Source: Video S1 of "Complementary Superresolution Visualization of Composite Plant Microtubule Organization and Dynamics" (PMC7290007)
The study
The authors use several superresolution light microscopy methods on living hypocotyl epidermal cells of Arabidopsis thaliana seedlings (3-4 days old) to follow cortical microtubules and MAP65-2, a protein that crosslinks microtubules into bundles.

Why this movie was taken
To record both components in the same cell over time. It is a single-panel, full-frame, two-colour Airyscan confocal time-lapse (63x/1.40 NA objective) of an untreated, stably transformed line. By the figure legend, green is TUA6-GFP (tubulin, marking microtubules) and red is tagRFP-MAP65-2; pixels with both signals look yellow. The main text instead names eGFP-MAP65-2 with mRFP-TUB6 for these recordings, which would swap the colours, but the abstract agrees with the legend. The printed clock runs from 0.0 to 147.1 s over 70 frames, about 2.1 s apart (the text gives about 1.5 s). No scale bar is visible in the frames supplied.

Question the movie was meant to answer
How do the microtubule and MAP65-2 signals change over time, and how do their positions and lengths relate to each other?

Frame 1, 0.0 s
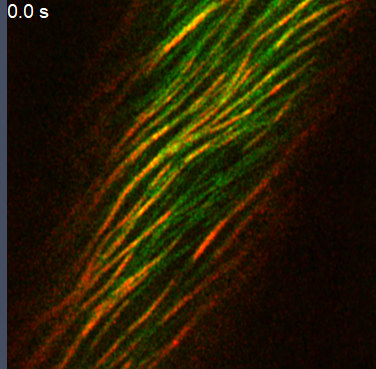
Cortical microtubules line the inner face of the plasma membrane in this hypocotyl epidermal cell. In plant cells generally, they guide cellulose synthase, and so wall anisotropy and growth direction. Each microtubule grows and shrinks at its ends, while its lattice stays largely anchored to the membrane. MAP65 proteins bridge neighbouring microtubules, preferentially antiparallel ones, about 25-30 nm apart, so even Airyscan shows a bundle as one line. Following TUA6-GFP and tagRFP-MAP65-2 together tests whether the crosslinker tracks overlaps as microtubules come and go. I follow the legend's label assignment; the main text would reverse it.

At the start, the array is strongly co-aligned, with filaments running nearly parallel and converging or diverging at shallow angles, the geometry that favours bundling. MAP65-2 does not coat this array evenly: it fills discrete stretches, some ending abruptly while fainter tubulin continues beyond. Those stretches are probably overlap zones, and the weak, MAP65-2-poor filaments between them probably single microtubules or loose groups. Toward the cell's flanks, MAP65-2 dominates several strands with little tubulin signal; since MAP65-2 needs microtubules to form such lines, weak tubulin detection where the cortex curves out of focus is likelier than microtubule-free MAP65-2. Polarity and turnover cannot be read from one frame.

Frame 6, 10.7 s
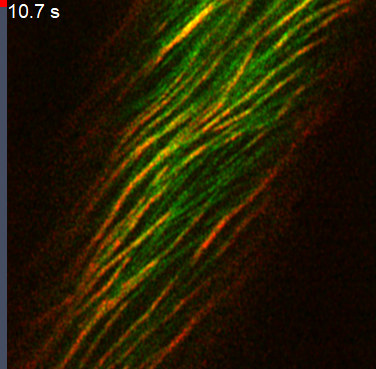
Two MAP65-2-decorated stretches shorten from their ends while most of the array stays in place, which is best explained by microtubule depolymerisation within bundles. In the centre of the cell, one strand's end retreats step by step along its own track. Beside it, the second arm of a closely paired strand withdraws in the same direction, leaving a single strand by about 8-10 s. Both retreats exceed the slight shift of the whole array. MAP65-2 is lost along with the shortening end, as expected if the crosslinker has no overlap left to bind. Fainter tubulin persists around these sites, so a partner microtubule may survive. Unbinding of MAP65-2 alone, or slight defocus, is less likely given the directional retreat.

Lower in the cell, a thin strand now reaches farther into the tubulin-rich, MAP65-2-poor region, possibly through growth. The other strong bundles persist, so turnover occurs at individual ends without reorienting the array.

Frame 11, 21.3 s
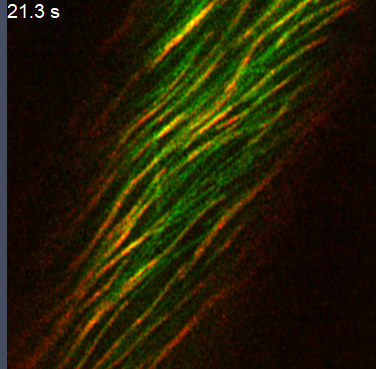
Growth and loss now run side by side in the array, so MAP65-2-decorated stretches are remodelled while the microtubules' overall alignment holds. The thin strand suspected of growing earlier has kept advancing along its own line into the tubulin-rich region. It carries only modest MAP65-2, which strengthens the case for polymerisation at a microtubule end.

In the upper-middle bundle, the decorated stretch dims from one side from about 15 s. A short, bright overlap with a fairly sharp lower end remains by 19-21 s, while a fainter strand continues beyond it. Probably one partner depolymerised and took the MAP65-2 binding sites with it; MAP65-2 unbinding from intact microtubules remains possible.

Near the flank, the strong MAP65-2 strand now appears joined to the strand below, across a former gap. An end may have grown to create new overlap, but a small focus change at the curved cortex could also reveal an existing link.

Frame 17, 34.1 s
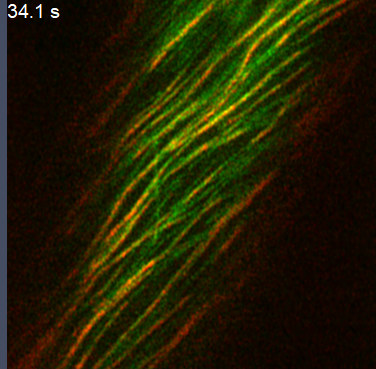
A new MAP65-2-decorated stretch forms within the tubulin-rich, previously MAP65-2-poor zone, showing that crosslinked segments can arise as well as disappear. It starts as a short segment near 25 s and lengthens at both ends by 34 s, nearly twice as far toward the upper end of the cell as toward the lower. Tubulin and MAP65-2 brighten together, so a microtubule probably grew alongside a faint neighbour, with MAP65-2 loading as overlap formed. MAP65-2 recruitment to an existing pair could look similar.

A faint microtubule behaves differently: from about 23 s it grows steeply downward from near the tip of a mid-cell bundle and crosses the next bundle by about 30-34 s, with almost no MAP65-2. Lying across the array, it has no parallel neighbour to be crosslinked to.

In the upper-middle bundle, the strand that had retreated regrows toward the upper end from about 19-21 s, tubulin ahead of MAP65-2, which fits a rescue or a second microtubule on the same track. The short, bright overlap below it fades after about 30 s, and the small MAP65-2-rich segment in the cell's centre also dwindles, probably through partner loss or unbinding. The earlier thin strand shows no further net growth, consistent with a pause. Alignment persists.

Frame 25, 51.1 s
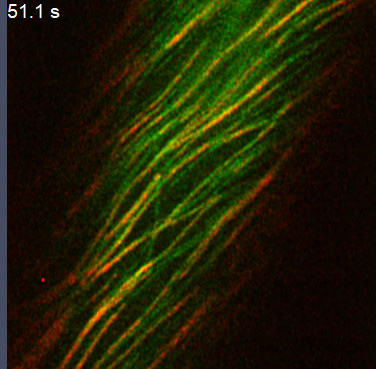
Individual microtubules keep rewiring the connections between bundles. In mid-cell, a MAP65-2-decorated strand extends stepwise until about 44 s, then reaches its neighbour at a shallow angle and makes little further progress. Its probably polymerising end carries MAP65-2 almost to the tip, suggesting either growth along a faint partner or rapid crosslinker loading. Contact alone does not show that the two strands have zippered.

Above it, the curved link between two bundles weakens from about 40 s and is gone by 49-51 s, leaving a straighter strand. A bridging microtubule probably depolymerised or detached; MAP65-2 went with it.

The segment that formed near 25 s now belongs to a longer, tubulin-dominated strand reaching toward the flank, so MAP65-2 did not spread uniformly along it. A faint microtubule crosses the array steeply and its lower end creeps onward with almost no MAP65-2. This fits a crosslinker favouring co-aligned overlaps over single microtubules.

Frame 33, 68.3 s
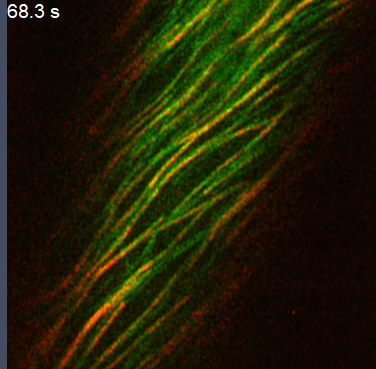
Microtubule growth and loss have rerouted a bundle in mid-cell. The strand with a blunt end at 51 s barely moves; instead, a strand extends down to it from the straight bundle above and closes the gap by about 60 s. Tubulin fills the gap first and MAP65-2 follows about 2-5 s later, from the upper side downward, so crosslinking probably follows overlap within seconds. By 62-68 s two closely spaced strands run through the site, one merging with the straight bundle and the other continuing into the curved one. Below it, one partner has dimmed in both signals by 68 s, leaving the decorated stretch displaced upward, probably through growth above and shrinkage or unbinding below.

The steep, MAP65-2-poor microtubule loses its whole upper part between 55 and 58 s, within one frame interval, while its lower part persists and bends toward the neighbouring bundle. This is at least four times faster than the end retreat seen in the first 17 s, so slow trailing-end loss during treadmilling is unlikely. Severing at the crossing with rapid depolymerisation of the freed piece, or its detachment from the cortex, fits better; in other Arabidopsis work katanin severs at crossovers [PMC10095862].

The strand that seemed stalled at its neighbour now reaches past it toward the flank, so that contact was probably a pause or crossing rather than a stable capture.

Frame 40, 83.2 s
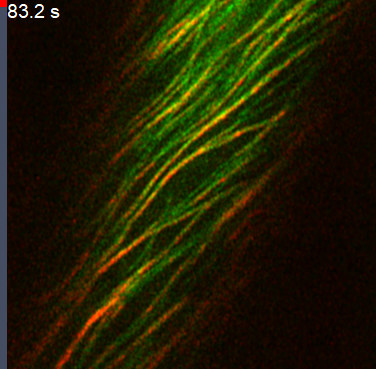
A second MAP65-2-poor microtubule starts to cross the open space beside the curved mid-cell bundle. From about 79-81 s a thin tubulin line rises steeply out of the tubulin-rich fan below and climbs toward the bundle through 83 s, as expected for a polymerising end. It could have been nucleated on the side of an existing microtubule, a common origin in plant cortical arrays, or be an older end growing out of the fan; its starting point is unresolved. With no parallel partner, it again carries no detectable MAP65-2.

At the shoulder of the curved bundle, a side strand visible since the start keeps its position and carries patchy MAP65-2, weaker than on the main arm. It is a lasting fork, so some shallow branches are stable and at least partly crosslinked. Nearer the upper end of the cell, a second fork is visible by 77-81 s.

Losses go on too. The side arm of the large lower bundle dims in both signals, while the main bundle keeps strong MAP65-2. The rerouted mid-cell pair persists as two separate lines, so that new connection is stable for at least 15 s.

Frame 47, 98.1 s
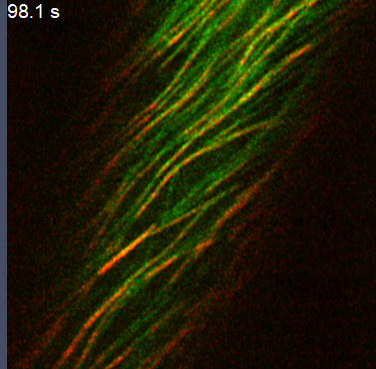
Several strands now shorten from their lower ends toward the upper end of the cell, consistent with depolymerisation from ends facing the same way, although polarity remains unmarked. The curved mid-cell bundle loses its lower continuation and has a blunt end by about 94 s, with MAP65-2 right up to it. The strand meeting that bundle's far tip shrinks to a short hook-like remnant by 90-94 s and is gone by 98 s, leaving the tip poorer in MAP65-2. A thin strand near the flank shortens similarly.

Growth runs the other way. The steep, MAP65-2-poor microtubule keeps climbing and reaches the curved bundle by about 92 s, still undecorated. The large lower bundle extends a strand toward the flank, tubulin first and MAP65-2 within a few seconds, and joins a MAP65-2-rich strand there by about 92-94 s. By 98 s MAP65-2 on it occupies two stretches with a weak gap, suggesting local partner loss or unbinding. The neighbouring bright overlap now has two sharp limits while a weaker strand continues upward, so crosslinking stays confined to part of the track. The fork at the curved bundle's shoulder persists.

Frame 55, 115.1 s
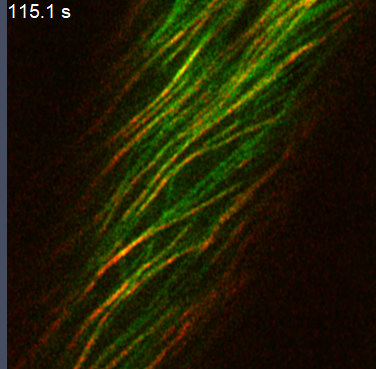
The array exchanges crosslinked partners in both directions. In the upper part of the cell, one bundle brightens in TUA6-GFP and MAP65-2 together from about 104-106 s, becoming the strongest tubulin strand there by 113-115 s. A microtubule probably grew along it and created new overlap, although slight focus change could add to the gain. The curved bundle beside it resolves into thinner, weaker strands, consistent with partner loss or loosening of crosslinks.

In the lower cell, MAP65-2 fills the weak gap in the strand reaching the flank, making a continuous link, so that loss of crosslinking was short-lived. The large bundle's other branch shortens quickly from its upper end after about 109 s, losing both signals. Retreats in the first 17 s were also from upper ends, whereas those at 90-98 s were from lower ends; this fits mixed polarity or shrinkage at both plus and minus ends.

The curved mid-cell bundle keeps its fork, and its blunt lower end creeps back only slightly, far more slowly than the shortening branch. Such slow loss would suit a minus end, but balanced turnover among several partners could look the same.

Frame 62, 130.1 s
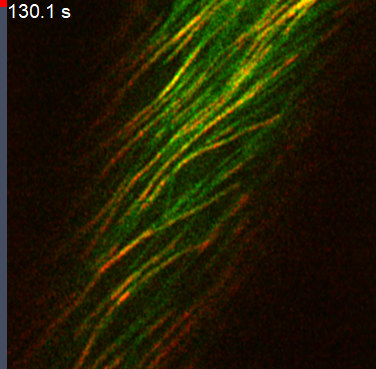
A shortening microtubule is probably rescued. The large lower bundle's second branch stops retreating from its upper end at about 119-122 s and then regrows along the same track, recovering about half of the lost length by 130 s with MAP65-2 close behind its tip. Its shrinkage had been about twice as fast as this regrowth, as dynamic instability predicts. In vitro, MAP65-1 and MAP65-4 raise rescue frequency in bundles [PMC3578873]; whether MAP65-2 does so here cannot be told.

Past its junction, the flank-linked strand loses MAP65-2 gradually from about 117 to 130 s, leaving a MAP65-2-rich end, while tubulin continues along the track and MAP65-2 farther out persists. That argues against a simple break and for partner loss or unbinding, with defocus at the curved cortex also possible. A strong strand near the upper end of the cell retreats from its upper end after about 120 s.

In the large lower bundle, the decorated stretch withdraws from below, leaving short bright overlaps while fainter tubulin continues past them, so at least one microtubule is spared. A strand beside the curved mid-cell bundle becomes more continuously decorated, and that bundle's main upper arm regains MAP65-2 toward its tip while its side arm weakens. Alignment persists.

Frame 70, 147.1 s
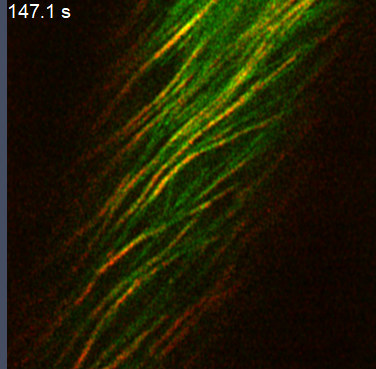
The rescued branch completes its regrowth while the flank link loses its crosslinker. The branch keeps polymerising along its old track until about 137 s, nearly reaching the bundle above, with MAP65-2 following. Beside it, MAP65-2 on the outer part of the flank strand disappears between about 130 and 136 s. After about 141 s the remaining MAP65-2 retreats to well short of the old junction by 145-147 s, while faint tubulin remains along the track. One partner probably depolymerised and took the overlap with it, though unbinding alone could look the same.

The curved mid-cell bundle's shoulder brightens in both labels from about 132 s, probably because a partner has been added, while its blunt lower end continues its slow retreat and MAP65-2 weakens toward its upper tip. Its neighbour keeps the decorated lower extension gained earlier. In the upper cell, the previously strongest tubulin strand keeps its signal until about 141 s, then thins in both labels, probably by partner loss. A nearby strand gains MAP65-2 as its companion fades, which could reflect new overlap or zippering.

Over 147 s, MAP65-2 has mostly followed changing overlaps without covering the whole microtubule array, whose alignment outlasts individual bundles.

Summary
Cortical microtubules in this hypocotyl epidermal cell form a co-aligned array in which MAP65-2 marks discrete stretches, probably overlaps between neighbouring microtubules. The array is remodelled through individual ends and partners rather than by reorienting. A decorated end retreats over the first 17 s and then regrows, while a new decorated stretch appears near 25 s and lengthens at both ends by 34 s. Between 51 and 60 s, a strand extending down from the straight bundle closes a gap and reroutes a mid-cell bundle. Two steep microtubules grow across the array, from about 23 s and about 79 s, with almost no MAP65-2; the first loses its upper part within one frame interval at 55-58 s. Several strands shorten from their lower ends by 98 s. The large lower bundle reaches the flank by 92-94 s, and its weak MAP65-2 gap fills by 115 s; MAP65-2 past that junction thins from 117 s and is largely gone by 147 s. Its other branch shrinks from 109 to 119 s and regrows along the same track by about 137 s. Polymerisation, depolymerisation, rescue and MAP65-2 binding and unbinding best explain these changes, though single microtubules inside bundles are not resolved. Throughout, alignment outlasts individual bundles, which in plant cells generally would help keep cellulose deposition directed.

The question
This movie answers the question partly. MAP65-2 lies along microtubule tracks but usually occupies only part of their length, often ending bluntly where fainter tubulin continues (0, 34.1 and 130 s). The two signals often lengthen together, with tubulin leading MAP65-2 by about 2-5 s where a gap was filled (51-60 s), and shorten together (0-17 and 109-119 s). Steep crossing microtubules carry tubulin with almost no MAP65-2 (23-58 s and from 79 s). MAP65-2 can also change on a track that keeps its tubulin, as in the gap at 98 s filled by 115 s and the flank strand after 117 s. The frames do not show whether MAP65-2 causes stability or merely follows overlap. Without a scale bar, lengths and rates can only be compared with one another. MAP65-2 contrast falls by about a quarter over the movie, probably partly by bleaching, so slow fading is weaker evidence than abrupt local loss. Focus may vary at the flanks, and the conflicting label assignment would reverse these relationships.

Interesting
First, strands shorten from upper ends (0-17 and 109-119 s) and from lower ends (90-98 s), and one blunt lower end creeps back from about 104 to 147 s at roughly a tenth of the speed of the fast upper-end loss. This could mean mixed polarity, or fast plus-end and slow minus-end loss. I am confident of the retreats but unsure of polarity; imaging EB1 with tubulin would test it.

Second, MAP65-2 loads onto a newly filled gap within seconds (51-60 s), whereas the second steep microtubule stays undecorated from about 79 s to the end. Overlap geometry, rather than microtubule age, probably decides loading. My confidence is moderate; faster imaging and FRAP on co-aligned and crossing microtubules would test it, and a nucleation marker such as GCP2 would show where the steep ones start.

Third, flank strands show strong MAP65-2 signal with little tubulin signal. Higher crosslinker occupancy is possible, but curvature, channel focus offset or swapped labels could explain it. I am sure of the pattern and unsure of its cause; z-stacks, bead registration and label-swapped lines would test it.

